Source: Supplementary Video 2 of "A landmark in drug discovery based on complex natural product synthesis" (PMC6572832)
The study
The authors make E7130, a derivative of the marine natural product halichondrin B, by total synthesis, and test what it does in cell-free assays, in cultured cells and in mouse tumour models.

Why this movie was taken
It is the treated half of a pair in a live-cell microtubule assay; the other movie (Supplementary Video 1) shows the same cell line without E7130. The cells are human U2OS osteosarcoma cells stably expressing EB3, a microtubule plus-end binding protein, fused to Azami-Green (EB3-AG, green). In this assay the movement of comet-like EB3-AG structures is used to visualise microtubule dynamics. Here the cells were treated with E7130 at 0.5 nmol/L for 60 minutes; the caption does not say exactly when filming began relative to adding the compound. Single panel, time-lapse on a fluorescence microscope with a 60x oil-immersion objective. The frame interval, total duration and scale are not stated, and no clock or scale bar is seen in the first and last frames.

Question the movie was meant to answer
What do the distribution and movement of EB3-AG look like in cells treated with E7130?

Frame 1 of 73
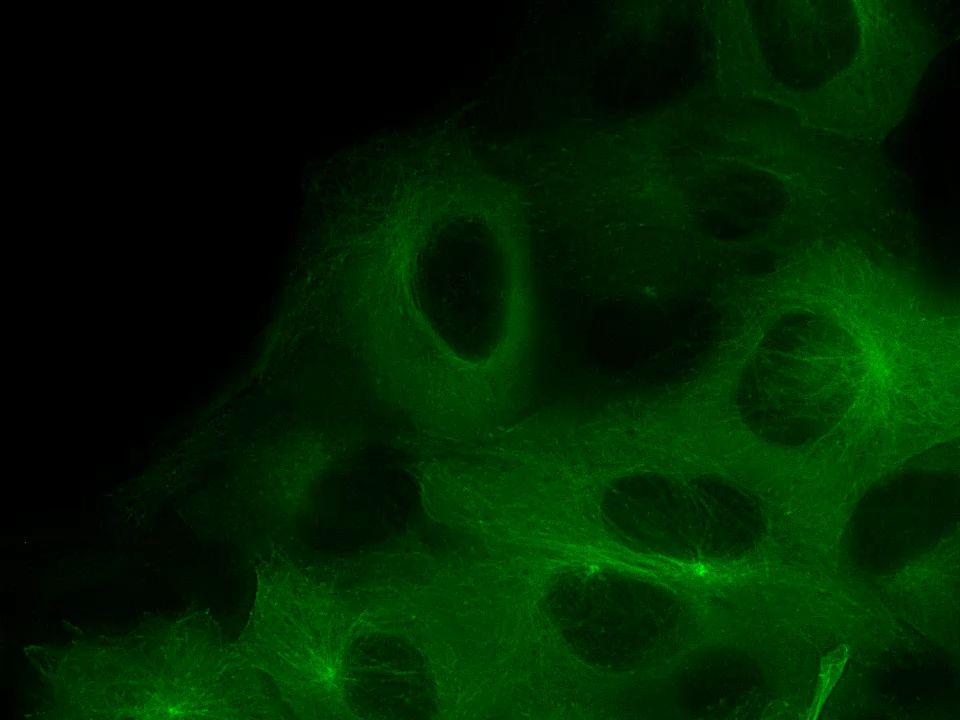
These U2OS cells are in interphase, each with a microtubule array radiating from a centrosome beside the nucleus. Tubulin dimers normally add to the outward-facing plus ends, and EB3 binds the freshly assembled stretch, which is still in or near its GTP state, then falls off as the lattice matures. A growing end therefore carries a short EB3 comet, and comet movement reports growth. Halichondrin-class drugs, as known from the relative eribulin, bind tubulin at plus ends and block growth, so E7130 should shorten, slow or erase the comets without necessarily dismantling the array.

In this frame the array is still there: EB3-AG marks bright centrosomes with fibres fanning from them, a dense bundle running between two neighbouring nuclei, and filaments crossing above or below nuclei. Much of the EB3-AG is diffuse in the cytoplasm and kept out of the nuclei, and much of the rest lies along fibres, with only faint, short specks that could be comets. That pattern would fit a drug that has removed EB3's preferred end sites, but overexpressed EB3 can also coat the lattice without drug. A still frame cannot show whether any end is growing; that needs the following frames and the untreated movie.

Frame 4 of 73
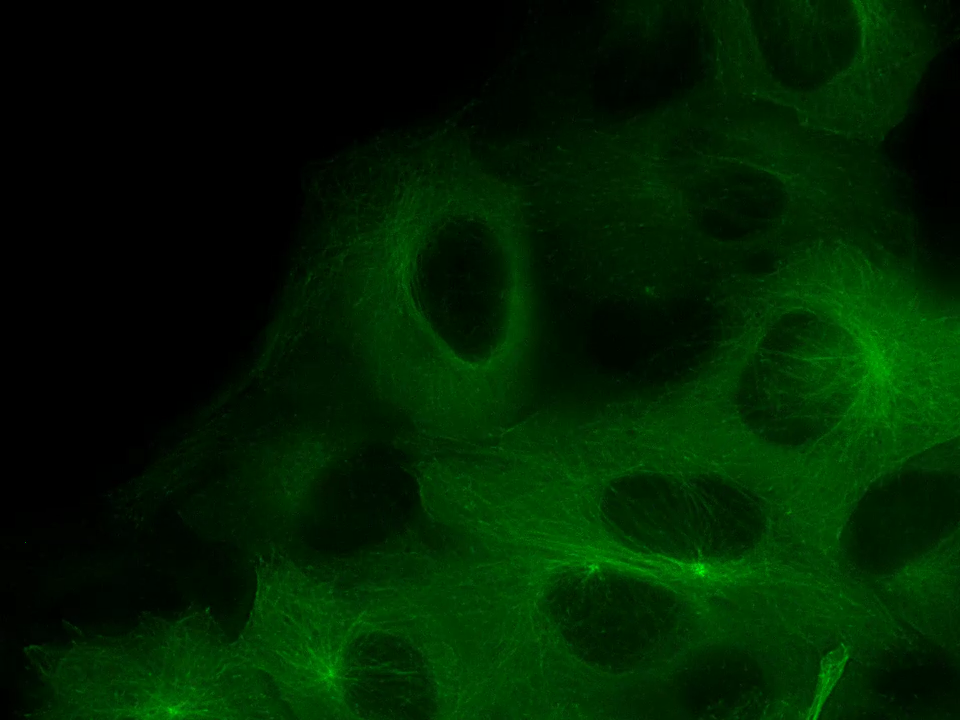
The microtubule scaffold holds steady over these few frames. The centrosomes, the fibres fanning from them and the dense bundle between the two neighbouring nuclei all keep their place and EB3-AG label, so E7130 is not visibly dismantling the array. The filaments crossing the nuclei shift slightly in curvature, probably because motors and cytoplasmic movement bend existing microtubules, which needs no growth at the ends.

Small EB3-AG specks in the cytoplasm do differ from frame to frame, but I cannot follow any one of them outward as a clear comet. The untreated movie shows the same field, cell for cell, and there many bright comets advance by less than their own length per frame and are easily matched. If both movies share a frame interval, comets outrunning the camera are therefore an unlikely explanation here. The specks could be short-lived bursts of assembly at ends that E7130 soon stalls, or microtubules drifting in and out of focus; a few frames cannot tell these apart.

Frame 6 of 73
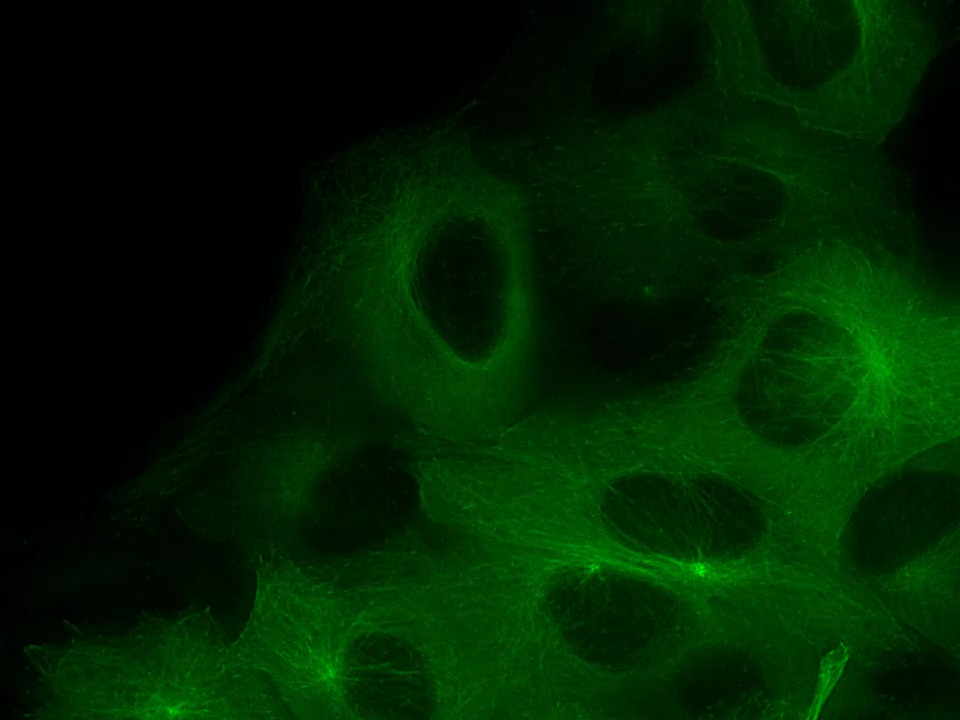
The microtubule array keeps its layout over these two frames, so any effect of E7130 on the plus ends is not reaching the scaffold on this timescale. The two centrosomes beside the neighbouring nuclei stay bright and fixed, with short EB3-AG-labelled fibres around them, and the bundle between the nuclei keeps its course. The centrosomal signal is weak evidence for growth, because in other cells EB proteins also bind there through anchoring proteins, independently of growing ends.

The fine filaments over the upper of these nuclei change only slightly in curvature. Short EB3-AG specks in the surrounding cytoplasm still rearrange between successive frames, but I cannot link them into outward paths. Their presence means EB3 has not been reduced to an entirely smooth lattice coat. Some ends may still be assembling briefly, though focus changes and short pieces of coated microtubule remain possible explanations.

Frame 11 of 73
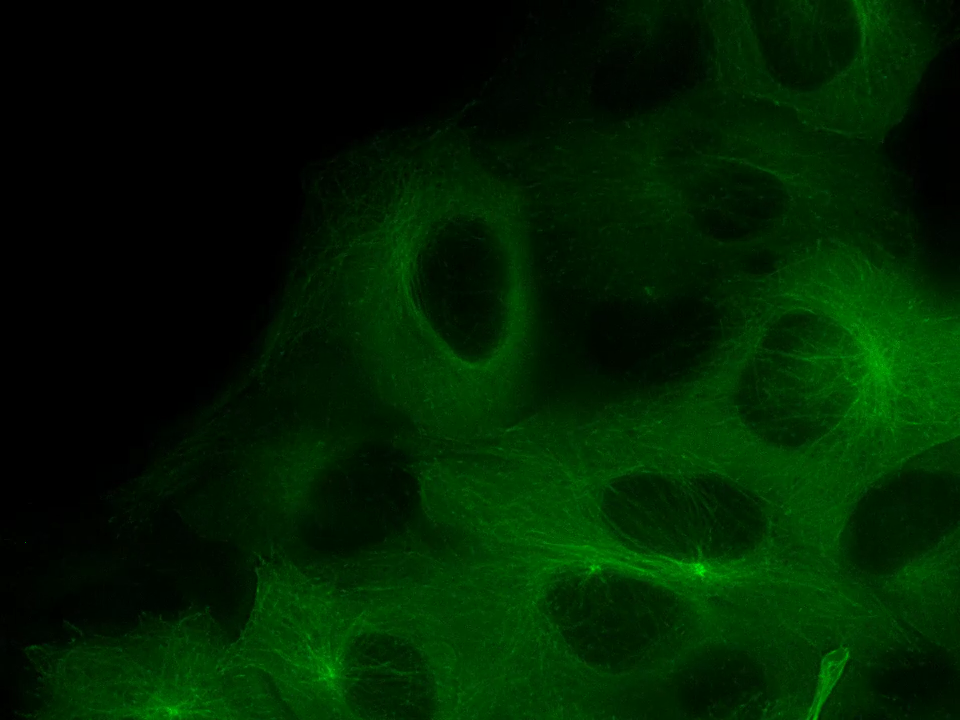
The microtubules remain anchored and largely unchanged over these five frames, so the cells still show no sign of losing polymer under E7130. Several EB3-AG-labelled filaments crossing the upper of the two neighbouring nuclei can be recognised throughout with only small shifts. Those microtubules are therefore neither shortening away nor being replaced on this timescale. Both centrosomes keep their short spokes, which vary slightly but do not lengthen progressively into the cytoplasm.

Most short EB3-AG specks around the nuclei still change position or visibility without forming an outward stream. One faint speck over the lower part of the upper nucleus is an exception: it makes small, consistent steps away from the centrosome, as a slowly growing plus end or a sliding microtubule would. If E7130 is acting at the plus ends, the likely result is a persistent array in which most ends pause and a few still creep forward. EB3-AG signal dips by a few per cent, but fibres, diffuse pool and nuclei dip together and the level in frame 4 was just as low, so this is fluctuation in brightness and not release from microtubules.

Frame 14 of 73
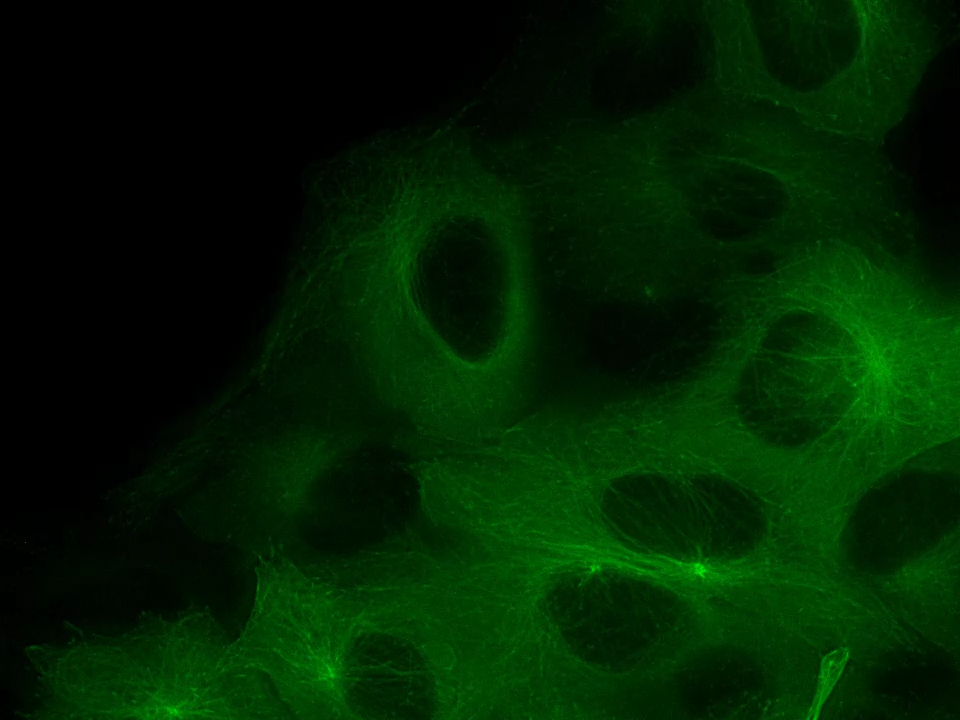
The microtubule array is still holding its form, with no net loss or outward extension that I can detect over these three frames. The dense bundle still fans from the centrosomal region into the cytoplasm beside it, and its main fibres keep their courses. Short EB3-AG specks, many lying along the fibres, change from one frame to the next, and those beside the bundle cannot be connected into directed tracks. Some plus ends may therefore be making brief excursions, though this does not measure their growth.

The dose helps explain how polymer could survive while growth is impaired. Cells generally contain micromolar tubulin, so 0.5 nmol/L E7130 in the medium is unlikely to work by tying up most free dimers, even if the drug accumulates inside. A few molecules at plus ends could be enough to interrupt assembly, as proposed for eribulin; in SKBr3 breast cancer cells, eribulin at this same 0.5 nmol/L strongly lowered the density of EB1 comets (PMC4747180). The stable array fits that mechanism but does not prove it.

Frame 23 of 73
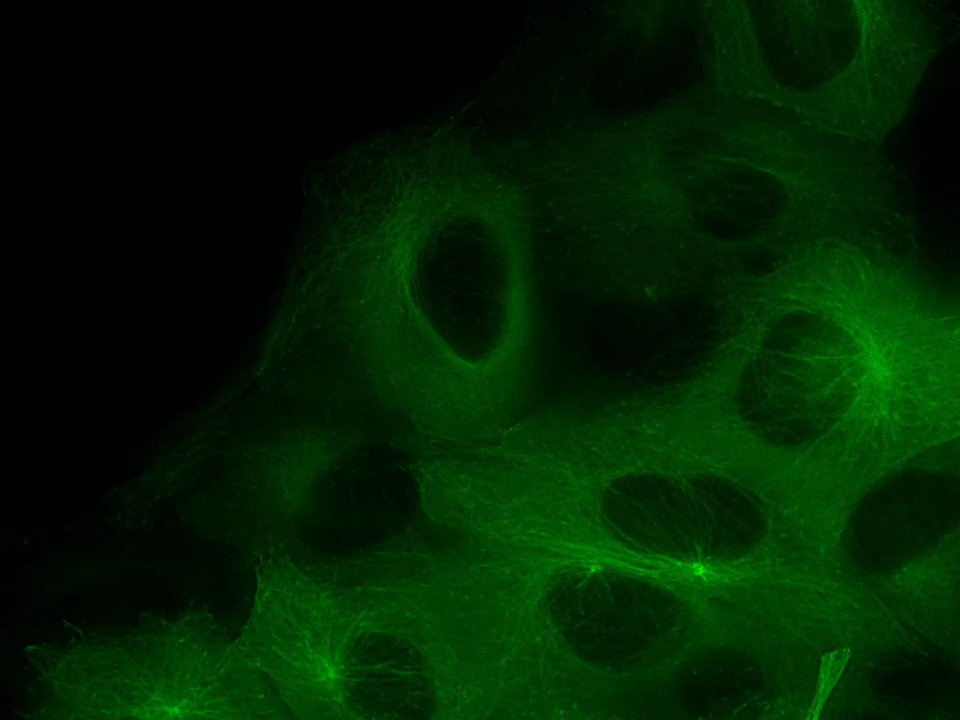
The microtubules keep their overall extent over these nine frames, the longest stretch compared so far, while at least one end appears to be creeping forward. The bundle between the two neighbouring nuclei, the filaments crossing those nuclei, and the radial arrays reaching the edges of the lower-left cells all persist. Eribulin suppresses growth with little effect on shortening (PMC4557013). If E7130 acts similarly, pausing would explain how the array survives with little growth to replenish it, although naturally stabilised microtubules would also persist.

Over the upper nucleus, an EB3-AG speck lying on a filament steps steadily away from the centrosome at roughly half the pace of comets in the untreated movie of these cells, assuming equal frame intervals. At the centrosome above the lower nucleus, the short spokes shift angle and carry brighter beads near their ends. Slow assembly at partly inhibited plus ends could do both, as could microtubules sliding or pivoting. Most specks elsewhere still flicker without traceable outward paths. EB3-AG brightness is essentially unchanged from the start to the end of this stretch, so there is no net release.

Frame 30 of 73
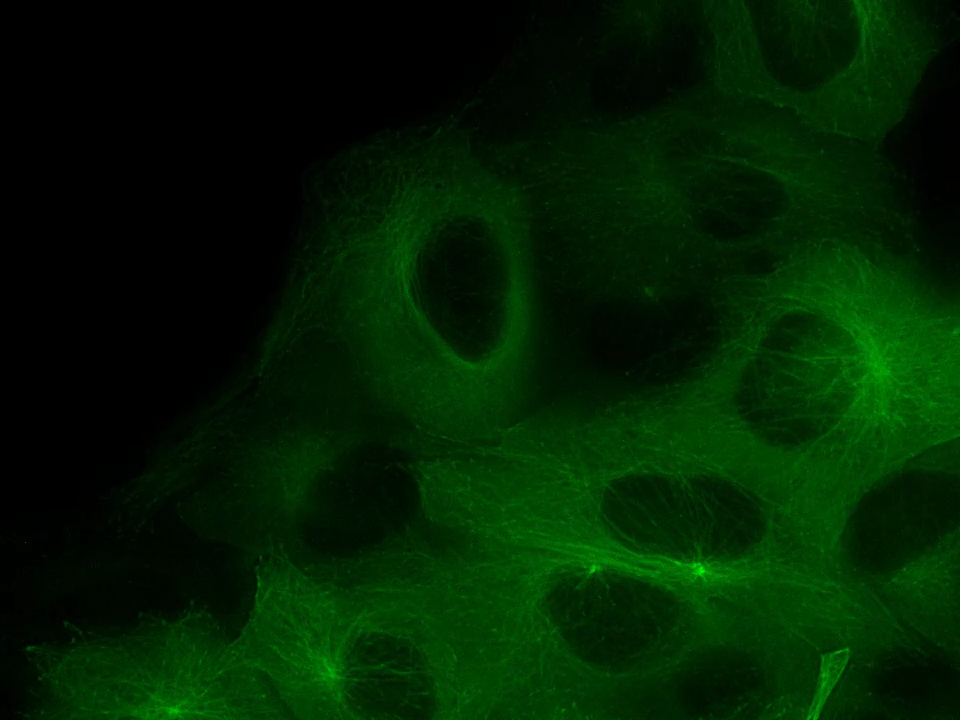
The microtubule array keeps its extent over these seven frames, so the cells still maintain their polymer under E7130, with slow movement at a few ends. The bundle between the neighbouring nuclei and its fan into the adjoining cytoplasm keep their main fibres. At the centrosome above the lower nucleus, one short spoke's bright end edges outward over the nucleus, while the end of another fades. The EB3-AG speck over the upper nucleus also keeps moving slowly away from its centrosome. Slow, interrupted growth at these ends is the simplest reading, but sliding of whole microtubules would look similar.

The specks within the fan reshuffle from frame to frame and give no traceable stream. EB3-AG brightness wavers by about two per cent in fibres and cytoplasm together, too little to show release. In other cells, EB proteins stay on microtubules for only seconds or less before exchanging with the soluble pool. The lasting fibre label is therefore probably continual rebinding to existing lattice. Lasting label shows that the microtubules persist, not that they are growing.

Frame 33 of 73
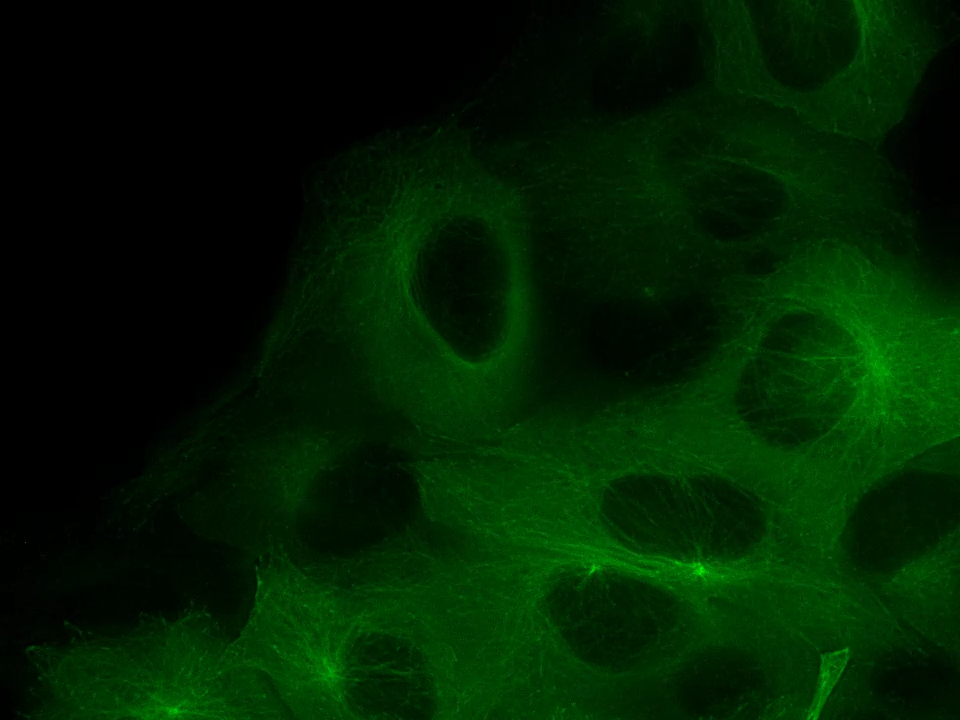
The microtubule array as a whole does not visibly grow or shrink over these three frames: both centrosomes, the bundle between the neighbouring nuclei and the filaments crossing the upper nucleus keep their positions and extent. Small changes in the centrosomal spokes and cytoplasmic specks are no larger than the earlier frame-to-frame variation, so they do not show a new response to E7130.

The filaments over the nuclei offer the cleanest test for comets, because EB3-AG is largely excluded from the nucleus and the diffuse background is low there. EB3-AG marks most of these microtubules as long, fairly continuous lines without a bright tip, which fits ends that are paused, lack a strong EB3-binding cap or lie outside the nuclear region. One oblique filament over the upper nucleus does carry a distinct short bright dash, and it advances slightly away from the centrosome. A few plus ends may therefore still be assembling under E7130, although a marked stretch of sliding lattice could move the same way.

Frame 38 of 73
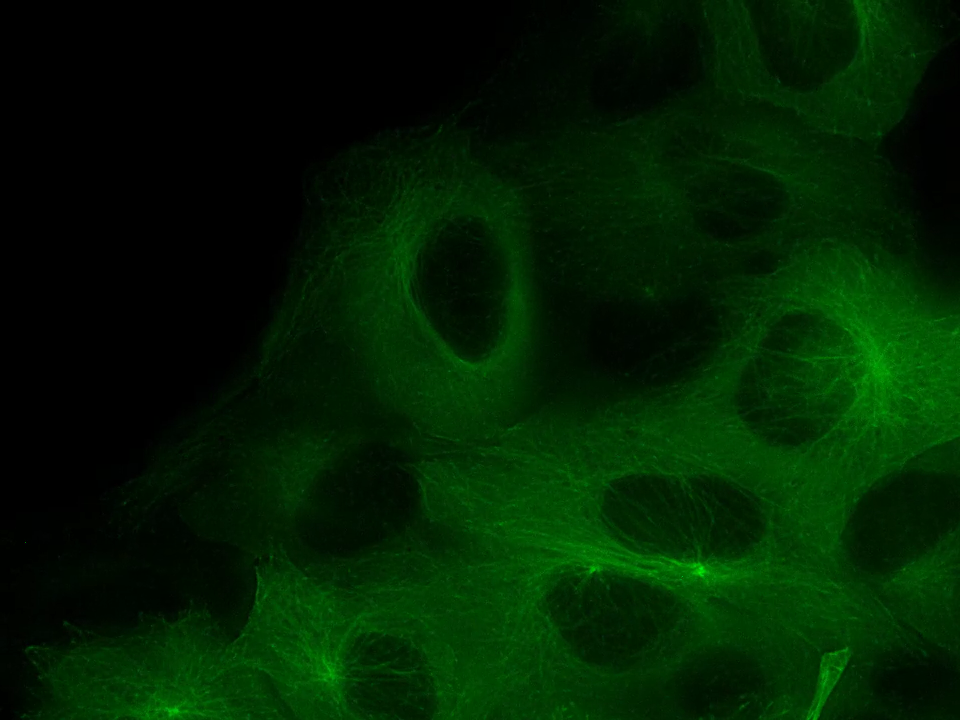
The microtubules over the nuclei change shape over these five frames, while the array as a whole keeps its extent. Above the upper of the two neighbouring nuclei, filaments that rise from the centrosome shift in spacing and curvature. Those crossing the nucleus to its upper right also bend and rearrange slightly. The centrosomes and the bundle stay in place, so the filaments are probably being bent or slid by motors and cytoplasmic flow, although slight refocusing could add to the effect. The bright EB3-AG dash over the upper nucleus is still moving outward but slowing, and over the lower nucleus a spoke reaches a little farther from its centrosome.

This movement matters for reading EB3-AG: a speck on a filament that is being pushed sideways or slid can change position without any tubulin being added. Some of the moving specks may therefore be riding on lattice instead of reporting growth. A slowing dash would suit a plus end that is stalling under E7130, but sliding that comes to rest would look the same.

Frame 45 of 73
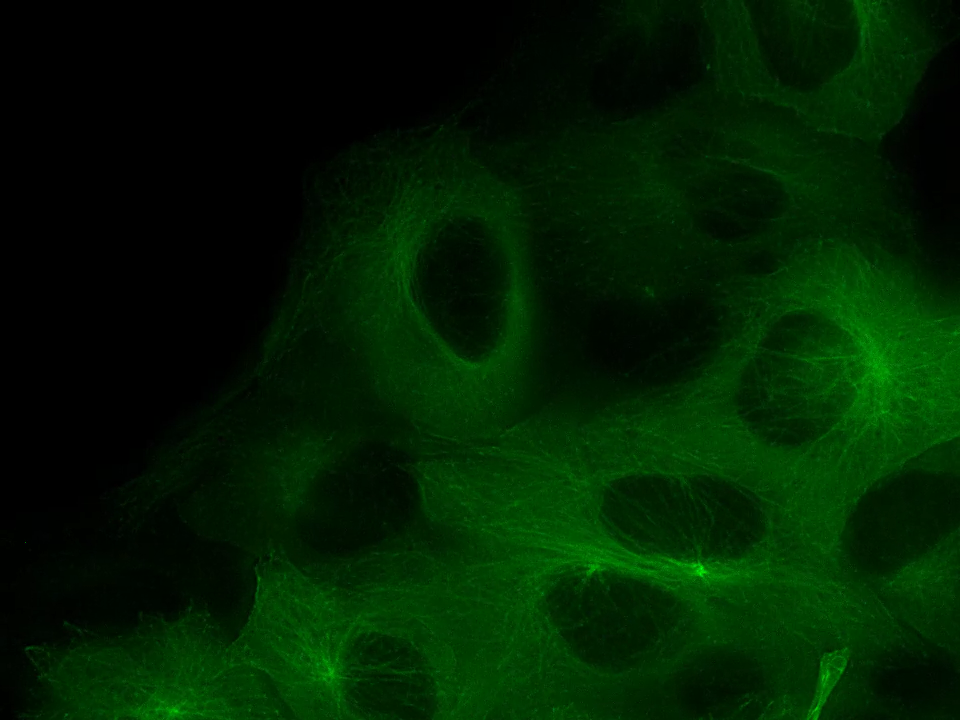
The microtubules keep their anchorage and overall extent over these seven frames, with modest bending and slow creep at a few bright points. Filaments rising from the centrosome across the upper of the two neighbouring nuclei change curvature and spacing again, while their bases stay at the centrosome. The EB3-AG dash on the oblique filament beside them has almost stopped. Over the nucleus to the upper right, a bright spot has appeared on a filament and edges along it, and a thin spoke over the lower nucleus lengthens slightly. Most cytoplasmic specks still give no traceable outward stream.

In untreated U2OS cells, EB3 comets advance at about 11 micrometres per minute (PMC4911123). Taking a typical nuclear length as a ruler, the comets in the untreated movie of these cells imply roughly half a second per frame, so this whole recording probably lasts well under a minute if the intervals match. Interphase microtubules usually turn over within minutes, so survival of the array during filming says little about the drug. Its presence after treatment still means that shortening is rare or that losses are being replaced.

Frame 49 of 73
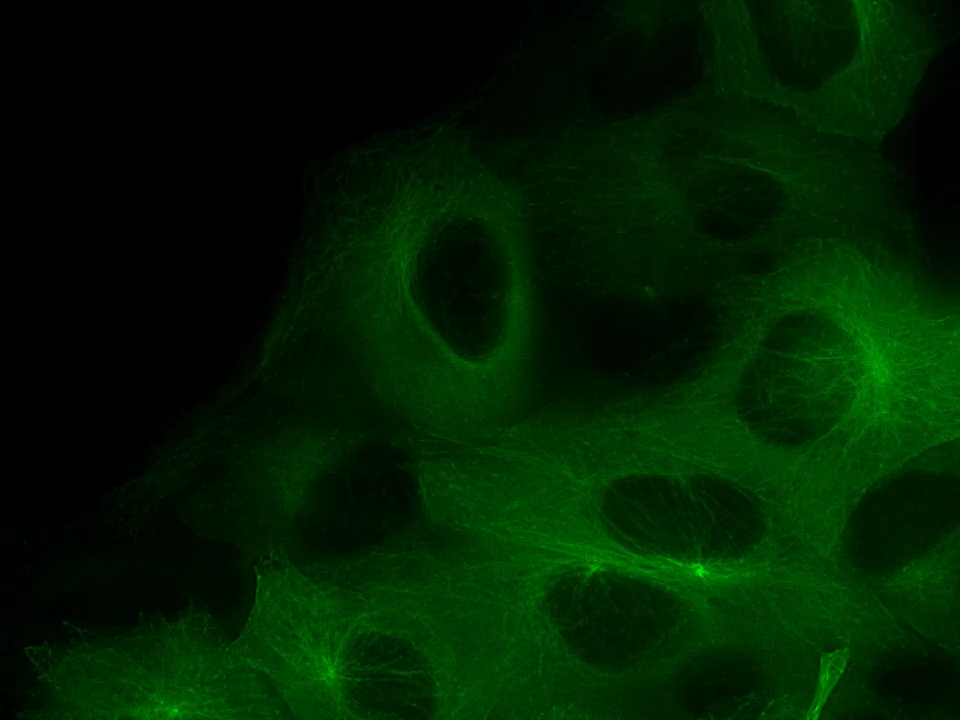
The microtubule array is again unchanged in layout and extent over these four frames. The bundle between the neighbouring nuclei and both centrosomes stay put, and the filaments above the upper nucleus bend only as much as before, so E7130 is still not causing visible polymer loss. The thin spoke over the lower nucleus now ends in a bright EB3-AG point, as an end with a small growing cap would.

Differences between cells matter for reading the label. The brighter cells, which probably express more EB3-AG, show it along long stretches of lattice, as excess EB3 is known to do. In the dim cell above them, toward the upper right, EB3-AG appears more as short, separate specks and dashes. In the untreated movie this same dim cell is full of bright, elongated comets that can be followed along straight paths. Here its specks are fainter, rounder and mostly untraceable. Because the cells are the same ones, expression level cannot explain that loss, although it may still set how much lattice is coated.

